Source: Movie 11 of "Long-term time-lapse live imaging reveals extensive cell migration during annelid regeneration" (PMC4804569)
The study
The authors paralyse adults of the small, transparent freshwater worm Pristina leidyi with tetrodotoxin, amputate the head or tail end, mount the worms in agarose under a coverslip sealed with halocarbon oil, and film regeneration and the behaviour of individual cells.

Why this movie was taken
It is a magnified detail of Movie 10, from a worm whose head end was cut off (about segment 5). No label or dye is used; this is transmitted-light DIC on a compound microscope. Single panel. By the paper's convention anterior, and so the wound side, is to the left. The recordings are z-stacks with 3 µm steps taken every 2 min; the clip appears to show one selected focal plane. The related figure places the view at the peritoneal lining of the lateral body wall. The printed clock runs from 06:39 to 08:00, apparently hours:minutes; whether zero is amputation or the start of imaging is not stated. Scale bar 20 µm.

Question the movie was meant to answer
What, if anything, do individual cells in this region do over time after head amputation, in position, shape and behaviour?

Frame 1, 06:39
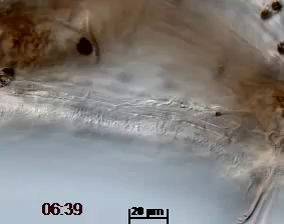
The frame shows the lateral body wall of a living worm, with its head removed a few segments forward, on the left. A thin cuticle and epidermis face the water, longitudinal muscle lies beneath, and a thin peritoneum lines the fluid-filled coelom. In annelids generally, this wall is a hydrostatic skeleton: muscle squeezes coelomic fluid, which also carries free coelomocytes. Tetrodotoxin, which blocks voltage-gated sodium channels, should quiet the muscle that nerves drive, so displacement of single cells can be read against a nearly still wall.

The wall looks intact, with fine lengthwise striations that are probably muscle fibres and peritoneal borders, and a chaetal bundle leaves it posteriorly. The brown masses inside are probably gut with chloragogen tissue, and the dark, rounded bodies, the largest about 8 µm across, are perhaps pigmented coelomic cells or detached chloragocytes.

On the coelomic face near the wound side, a granular, spindle-shaped profile about 20 µm long lies flat along the wall beside a dark granular cluster. It is very probably a crawling cell: in the longer recording from the same worm, a profile with the same domed outline travels about 30 µm along this lining toward the wound in the preceding half hour. Farther back, a low, bright-edged profile on the lining could be another cell or a fold. Annelid regeneration draws on local dedifferentiation and, in some species, on migrating cells. The test is whether these profiles travel against the striations, in which direction and with what shape.

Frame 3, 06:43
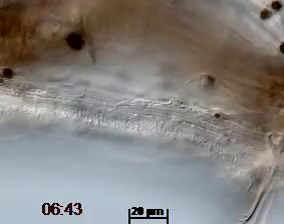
Two low profiles on the peritoneal lining move toward the wound within minutes while the outer wall stays put, the first direct sign that cells crawl here. The granular spindle beside the anterior dark cluster shifts about 5 µm forward, its domed back and its tapering rear together, although the epidermis and striations under it do not move measurably. Farther back, the bright-edged profile advances about 4–5 µm and arches slightly, drawing away from a sinuous edge behind it that keeps its place and is probably a peritoneal fold. Forward movement of whole outlines past fixed neighbours fits adhesion-dependent crawling, although a small focal change could exaggerate so short a step.

The gut moves separately. The dark body beside it shifts about 5 µm forward and away from the wall as the gut masses change outline, so it is probably carried by gut or fluid movement that persists under tetrodotoxin.

A granular, rounded body, perhaps a coelomocyte, has come into focus in the posterior coelom, with a faint thin projection toward the wound. It may have drifted into the plane.

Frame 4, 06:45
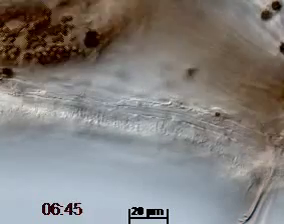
The low profile on the lining advances again, about 3 µm toward the wound in two minutes, and its front rises into a shallow arch. The sinuous edge behind it keeps its place, so the gap between them widens; the small dark granule and nearby striations barely move either. A fold brought into focus would not leave its neighbours behind in this way, so an elongated cell sliding over the peritoneum is now the better reading. The granular spindle beside the anterior dark cluster also draws its rear limit several micrometres toward the wound, a second cell moving the same way, although defocus could shorten its outline. A small curled edge between the two has faded.

The gut cannot be carrying them. The dark body on its surface has gone back about 8 µm posteriorly, reversing its earlier forward shift, and the granular tissue around it, probably chloragogen, has swung into sharp focus. Back-and-forth displacement on a two-minute scale fits residual peristalsis or coelomic fluid movement. The rounded body in the posterior coelom is now fainter, and if it is the same one, it lies about 10 µm forward and inward; drift explains that as well as motility.

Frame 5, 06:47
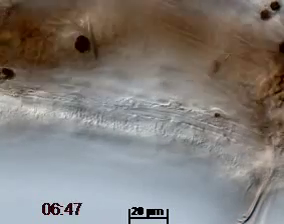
The cell on the lining gathers into a low dome as it advances about 3 µm more toward the wound. It had been drawn out along the peritoneum; its rear now ends in a textured mound, while the sinuous edge and the small dark granule behind it stay put. Shortening from the rear with continued forward gain suits a crawling cell releasing its trailing contact, probably by actomyosin contraction. The wall itself moves only about half a micrometre, too little to account for the step.

The leading cell, the granular spindle by the anterior cluster, has become hard to trace. Dark flecks and a pale tip remain on the lining there, so it may be moving on toward the wound or passing out of focus.

The gut moves separately. The dark body on its surface goes about 5 µm back toward the wound and slightly toward the wall, its second reversal, while anterior chloragogen-like granules blur and similar tissue comes into view posteriorly beside the wall. This probably reflects residual contraction sliding and rolling the gut through the focal plane. The coelomic body is gone from its former place; a small elongated profile about 14 µm posterior could be the same one, carried back by fluid, but identity is uncertain.

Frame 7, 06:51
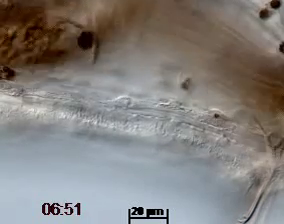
The crawling cell now stands as a distinct dome about 9 µm long on the lining, and it has gained another 2–3 µm toward the wound. A round, textured body about 4 µm across appears beneath its crest, perhaps the nucleus, and travels with it. The small dark granule stays put beneath its own low arch, and the fold behind the cell does not move, so the advance belongs to the cell. Nearer the wound, the granular spindle has almost gone from view, leaving only a small granular patch on the lining; the leading cell has probably crawled on past the anterior dark cluster.

The gut keeps rocking while the wall holds still. Chloragogen-like tissue withdraws from the posterior wall as granular tissue sharpens anteriorly, and the dark body on the gut shifts only about 2 µm. The withdrawal opens a clearer coelomic space and exposes a thin forked structure at the chaetal base, perhaps a septal edge or chaetal-sac muscle.

The posterior coelomic body hardly moves at first, then travels about 17 µm toward the wound and somewhat toward the wall within two minutes, if it is the same body. Its outline goes from elongated to round to compact, which could be tumbling or a coelomocyte changing shape. The sudden speed, as the gut withdraws, favours fluid transport over crawling.

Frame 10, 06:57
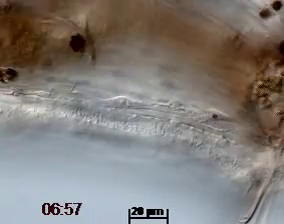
The crawling cell spreads along the lining while a free cell passes it in the coelom. The dome lengthens from about 9 to 20 µm by 06:55, with thin tapering margins fore and aft, and stays so at 06:57 while nearby striations hold still. Its crest and the round body beneath it gain only 2–3 µm toward the wound in six minutes, so the cell has slowed while it flattens, probably extending thin protrusions over the peritoneum. Refocusing may add to the apparent length of the margins. The arch over the small dark granule also flattens posteriorly, though the granule stays put.

At 06:53 a round cell about 9 µm across, holding two or three dark inclusions, lies against the peritoneum, roughly 10 µm wallward of where the compact body was. It is probably that body brought into focus, which supports a granular coelomocyte. It is gone by 06:55, so it did not settle; fluid transport or a change of depth fits better than crawling.

Chloragogen-like tissue returns over the chaetal base as the dark body rocks back, then forward, consistent with continuing gut movement.

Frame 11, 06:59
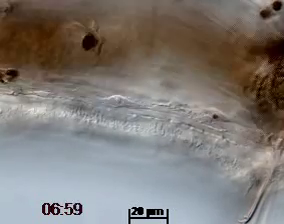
The spread cell starts moving faster again. Its crest and the round body beneath it shift about 2–3 µm toward the wound in two minutes, as much as in the previous six, while the small dark granule and adjacent striations stay in place. Its long, thin rear margin shortens and the crest thickens. Spreading followed by gathering of the rear fits a cell adhering to the peritoneum and pulling itself forward, a cycle it has now shown twice. The internal body moving with the outline makes a change of focal depth an unlikely cause. The arch over the granule stays anchored, with only minor changes in outline.

The gut moves independently: its dark body goes about 6 µm posteriorly, and thin lines beside it shift the same way, suggesting they belong to the gut surface or its attachments rather than a fixed septum. Chloragogen-like tissue pulls back from the chaetal base again. This reversing motion cannot explain the cell's forward shift.

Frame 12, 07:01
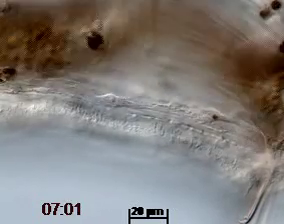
The cell on the lining keeps up its faster advance. Its crest and round inner body move about 3 µm toward the wound in two minutes, while the small dark granule and neighbouring striations stay nearly in place. The front margin gains 2–3 µm and the crest becomes lower and sharper, so the leading edge and the cell's bulk move together. That fits actin-driven crawling on the peritoneum at roughly 1–1.5 µm/min. The cell's identity remains open: a peritoneal cell, an attached coelomocyte or a migrating stem-like cell.

The gut moves the other way: its dark body slides about 3 µm posteriorly as chloragogen-like tissue sharpens anteriorly and withdraws from the posterior wall. This opposite motion argues against gut drag. The withdrawal also reveals a thin curved border running down to the chaetal base, probably peritoneum or a septal edge over the chaetal sac.

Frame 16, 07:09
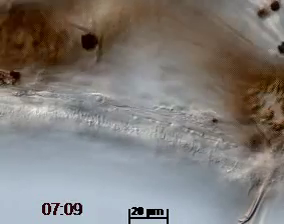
A cell on the peritoneal lining keeps crawling toward the wound. Its crest advances about 6–7 µm in eight minutes, in successive forward steps until 07:07; by 07:09 it holds its place while the wall beneath it slips back about 1 µm, so it is still gaining slightly on its substrate. The round, textured body inside travels with the crest, as expected for translocation of a whole low cell rather than a fold sharpening at one edge. The average, just under 1 µm/min, suits adhesion-dependent, actin-driven crawling, though the mechanism and cell type remain unproven.

The gut cannot account for it. Its dark body swings about 6 µm forward by 07:05, then returns roughly halfway, while the crest never reverses; the anterior dark cluster finally shifts about 3 µm posteriorly, against the cell's direction. Chloragogen-like tissue returns over the chaetal base and hides its curved border. At 07:09 the small dark granule and the striations around it dip nearly 2 µm wallward together, perhaps because gut pressure deforms the lining.

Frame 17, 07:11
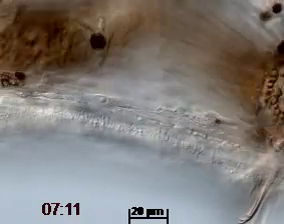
The gut now pulls back, and this time it seems to drag the body wall with it. Its dark body goes about 4 µm posteriorly and the anterior dark cluster about 3 µm, while the wall under the crawling cell shifts about 2.5 µm the same way; farther back, the small dark granule and its striations shift about 1.5 µm, and the chaetal bundle hardly moves. The wall is therefore not perfectly fixed, and cell position is better read relative to its striations.

On that basis, the cell on the lining has paused rather than reversed. Its crest and round inner body slip back about 2 µm with the tissue, keeping nearly the same outline, so it remains attached to the peritoneum. Crawling cells often advance in bouts, but two minutes cannot show whether this one has stopped.

Posteriorly, rounded, bead-like chloragogen cells come into focus as the gut draws away, reopening a clear coelomic space and exposing the thin border toward the chaetal base.

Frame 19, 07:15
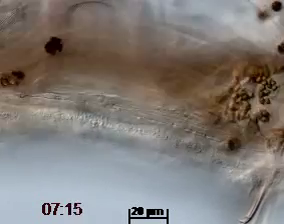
A large gut surge dominates this interval, after two minutes in which the lining barely changed. Through 07:13 the cell on the peritoneum keeps its crest and outline in place, extending its pause to about four minutes. Meanwhile, the posterior chloragogen tissue is already sliding several micrometres forward. A pale, crescent-shaped profile also appears briefly in the coelom, perhaps a drifting cell or a fold.

By 07:15 bead-like chloragogen clusters have moved far over the posterior lining, and the dark body lies about 23 µm nearer the wound, if it is the same one. Its outline is now lobed, so identity is uncertain. The chaetal bundle stays fixed, which fits a strong residual gut contraction rather than whole-worm movement. Another dark, rounded body, possibly a chloragocyte, has been swept forward of the chaetal base.

The crawling cell rides out the surge in place. Gut tissue passing over it dims it, but its upper edge and the round body inside remain recognisable within about 1 µm of their former position, as does the wall beneath. Its grip on the peritoneum therefore withstands a shove that moves the gut more than twenty micrometres. A faint dark spot suggests the small granule also remains in place.

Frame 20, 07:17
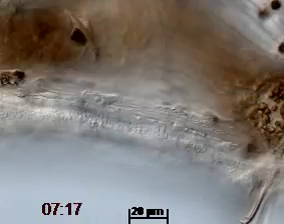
The gut recoils from its forward surge, and the crawling cell has begun to spread toward the wound again. The same low profile, with its round inner body, is now about 18 µm long: a thin, slightly curled front margin reaches ahead of the textured body, while the rear has barely moved. The inner body gains about 1.5 µm relative to the wall. A front that extends before the rear releases fits protrusion at a leading edge as the pause ends.

Bead-like chloragogen tissue withdraws about 15 µm posteriorly, and the dark body returns about 13 µm, just over half its earlier displacement. This suggests a residual contraction relaxing, with the gut wall springing back. The dark body now sits angular between thin, apparently taut strands, which supports its attachment to the gut surface; its lobed outline was probably rotation or defocus. The rounded body near the chaetal base moves roughly 9 µm the same way, so it is probably a chloragocyte carried by the gut or fluid, not crawling.

The small dark granule reappears within about 1 µm of its former place, under a low arch with a thin posterior margin, confirming that it never left.

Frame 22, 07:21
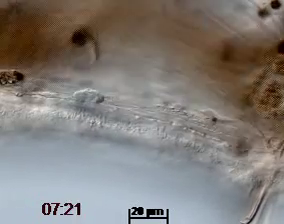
The crawling cell gathers itself into a compact mound and moves toward the wound, its clearest change of shape so far. At 07:17 it was a low, spread profile about 18 µm long. Its front reaches about 4 µm farther forward, mostly by 07:19; then its rear comes forward about 7 µm, mostly in the last two minutes, leaving a lobed, textured body about 16 µm long bulging into the coelom. Front extension followed by faster rear retraction fits a crawling cell releasing its rear adhesions and contracting, probably through actomyosin. Nearby striations and the small dark granule hold still, so a focus change is a poor explanation.

The round body inside, which has marked this cell throughout, loses its outline by 07:21 as the cytoplasm turns coarsely textured. Nuclear reorganisation before division could do this, but so could the cell thickening out of the focal plane.

The gut is quieter: its dark body shifts only a few micrometres, so gut drag cannot explain the advance. Posterior chloragogen tissue retreats and blurs, re-exposing the border toward the chaetal base, while the presumed chloragocyte there drifts about 5 µm forward.

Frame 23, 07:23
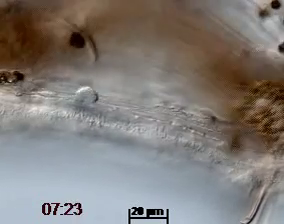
The cell on the peritoneum is rounding up rather than travelling. Its lobed body, about 16 µm long at 07:21, is now a smooth dome about 12 µm long that bulges roughly 1 µm farther into the coelom. The rear margin comes forward about 3 µm, but the front draws back 1–2 µm, so its centre barely advances. Neighbouring striations keep their place and sharpness, which argues against refocusing or wall drag. Both ends pulling in suggests that cortical actomyosin tension is outweighing adhesion. That could be a gathering phase between crawling bouts, but the retracting front and the loss of the round inner body also fit entry into mitosis or preparation for detachment; no chromosomes or furrow are visible to decide.

The gut moves separately. Bead-like chloragogen tissue slides back over the posterior lining, hiding the border toward the chaetal base, and the presumed chloragocyte there shifts about 4 µm forward. The anterior dark body moves only about 2 µm, and the small dark granule stays put under its arch.

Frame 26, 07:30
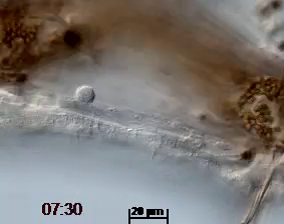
The cell on the peritoneum has become a near-sphere about 10 µm across and stopped travelling. Most of the rounding is complete by 07:25; it stands higher in the coelom by 07:27 and keeps that form at 07:30, its centre shifting less than 1 µm. Cortical tension probably now dominates over spreading, leaving only a narrow contact with the lining. Holding the sphere for about five minutes makes a brief gathering between steps less likely and fits mitotic rounding or loosening before detachment, but no chromosomes or furrow show which.

The small dark granule, nearly still until now, moves about 4 µm toward the wound by 07:27 together with the arch over it, while nearby striations hold still, and perhaps 2 µm more by 07:30. It can no longer serve as a landmark and is probably an inclusion in another motile cell. The focal plane shifts by 07:30, making that last step and the new wall texture uncertain. The gut's dark body moves only 2–3 µm, so no surge explains the rounding.

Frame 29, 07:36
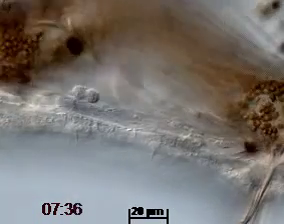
The rounded cell on the peritoneum divides, which makes mitotic rounding the best explanation for its long pause. It holds a sphere about 10 µm across at 07:32, with faint transverse streaks that might be aligned chromosomes, though unstained DIC cannot establish this. By 07:34 it lengthens to about 11 µm along the wall, as expected when the spindle elongates in anaphase. By 07:36 a deep cleft separates two rounded daughters, roughly 7 µm each and still touching, spanning 14–15 µm. The cleft formed within about two minutes, probably through an actomyosin ring. A second cell drifting alongside is unlikely, because one parent has been replaced by two smaller bodies.

The parent is the cell that crawled here along the lining, so a motile cell in this region can stop and proliferate. Both daughters remain beside the lining. The gut moves only a few micrometres. The other cell's granule and arch are out of focus; they appear about 2 µm nearer the wound, but the blur makes that uncertain.

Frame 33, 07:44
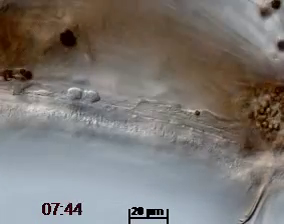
The two daughters are leaving mitotic rounding and beginning to settle back onto the peritoneum. At 07:38 they are smooth, nearly separate spheres; by 07:40 they touch again, and by 07:42 each is lower and broader, lying closer to the lining. Their centres move from about 7–8 to 10 µm apart by 07:44, mostly because the anterior daughter shifts toward the wound. Cortical tension probably falls after mitosis while adhesion to the lining recovers. An intercellular bridge could still join them, but none is resolved. The focal plane changes between 07:40 and 07:42, so part of the flattening may be optical; neither daughter has clearly resumed crawling.

The same change brings the second cell's granule back under a low profile with a thin posterior margin over 15 µm long. This supports an inclusion in a spread cell, but it barely advances here. The gut's dark body shifts about 5 µm, mostly inward, without carrying the daughters along.

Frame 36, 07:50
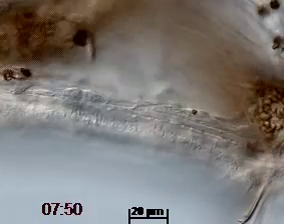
The two daughters are respreading on the peritoneum, continuing their exit from mitosis. At 07:44 they are still bright, rounded beads spanning about 17 µm; by 07:48 they are low, finely textured domes, and by 07:50 the pair covers roughly 23 µm. The anterior daughter's margin extends 2–3 µm toward the wound and the posterior daughter's about as far or slightly farther the other way, while the border between them barely moves. This outward spreading suggests renewed adhesion and actin-driven protrusion as cortical tension falls; it is not yet net migration. Nearby striations remain visible throughout, which strengthens the flattening inferred earlier, though slight defocus may soften the outlines.

The second cell's granule steps about 1.5 µm toward the wound, mostly by 07:48, as the thin margin behind it lowers. That is compatible with slow crawling but too small to prove it.

The gut's dark body rocks and ends about 6 µm posteriorly, against the granule's shift, so gut drag is unlikely.

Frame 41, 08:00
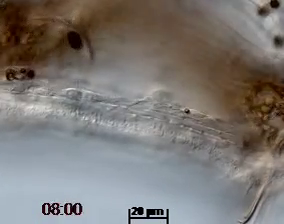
The second cell on the peritoneum now makes a clear step toward the wound, strengthening the case that it crawls. Its granule advances about 4 µm, mostly between 07:52 and 07:56, then nearly stops, while nearby striations hold still. The low contour around it shifts forward by a similar amount, so the cell body probably travels with its inclusion. The gut's dark body happens to swing forward about 4 µm in the same minutes, while the anterior dark cluster near the lining drifts about 2 µm backward; the still striations are therefore the better evidence against drag, together with the granule's failure to follow the gut's earlier reversals.

The two daughters continue to flatten without clear net migration. The posterior one thins into a tapering profile, while a smooth oval about 6–7 µm across in the anterior one may be a re-formed nucleus. A pale dome ahead of the second cell sharpens, but could be a coelomocyte or a cell partly out of focus.

This clip thus supports both wound-directed crawling and division at the lining; whether these cells contribute to regenerated tissue remains unknown.

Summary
The lateral body wall encloses a fluid-filled coelom in which the gut continues to move, while cells on the peritoneum crawl independently toward the wound. Despite tetrodotoxin, the gut rocks throughout and surges forward at 07:15, then recoils; the chaetal bundle stays nearly fixed. As the clip opens, a leading cell is passing out of view on the wound side. Behind it, another cell is already advancing: it gathers into a dome by 06:51, spreads by 06:57, moves faster until 07:07, then pauses and slips back with the wall at 07:11. It keeps its grip through the surge, extends its front at 07:17, and gathers by 07:21. It becomes a sphere about 10 µm across by 07:25–07:30, elongates at 07:34 and is cleft into two daughters by 07:36. These settle from about 07:40 and are flat by 08:00. A third cell, marked by a dark granule, moves toward the wound in steps, mainly after 07:25. Adhesion and actin-driven protrusion probably power the crawling; cortical tension probably drives the rounding. Neither mechanism is shown directly.

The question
The movie answers it well for behaviour. Individual cells crawl toward the wound, change shape in cycles of spreading and gathering, and one stops, rounds and divides. Relative to the wall, the dividing cell gains roughly 35 µm from 06:39 to 07:27, about 0.7 µm/min, of which about 20 µm comes after 06:57; a round inner body lets it be followed from about 06:51 to 07:19, including through the surge. The third cell's granule gains about 16 µm overall. The gut reverses repeatedly while these cells do not. Division is clear from 07:30–07:36, and respreading from 07:40–08:00. Cell type, any wound-specific attraction and the daughters' fate remain unanswered. The study's own labels call the cells moving here "sliders" and elsewhere neoblast-like, and a review states that in this worm neoblasts move along the lateral body walls during head regeneration (PMC8392629); nothing in this clip tests that identity. Its companion plots show far more slider positions in one head-cut worm than in one uncut worm, which also has some, so the cut probably raises this movement but may not be needed for it.

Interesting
1. A migrating cell stops, rounds and divides along the wall, and neither daughter clearly resumes net migration within 24 minutes. Migration and proliferation may alternate in one population. In the oligochaete Enchytraeus japonensis, neoblasts near the cut divide and both daughters then migrate together (PMC3353931). Division is nearly certain, and that the crawler was the parent is almost as secure. Chromatin and membrane labels with longer tracking would test whether the daughters re-migrate.

2. Three cells move along the same lining in the same direction, the third making its clearest advances after the second begins rounding. They could share a wound cue, follow the same longitudinal substrate or be unrelated. The direction is secure, coordination speculative. Tracking many cells in head-cut, tail-cut and uncut worms, with ablation of the leading cell, would separate these.

3. The gut contracts under tetrodotoxin, perhaps through calcium-based, muscle-generated activity; incomplete block is possible. Movement is certain, its cause unknown. Calcium imaging, higher tetrodotoxin doses and calcium-channel blockers would test it, and whether gut motion influences migration.

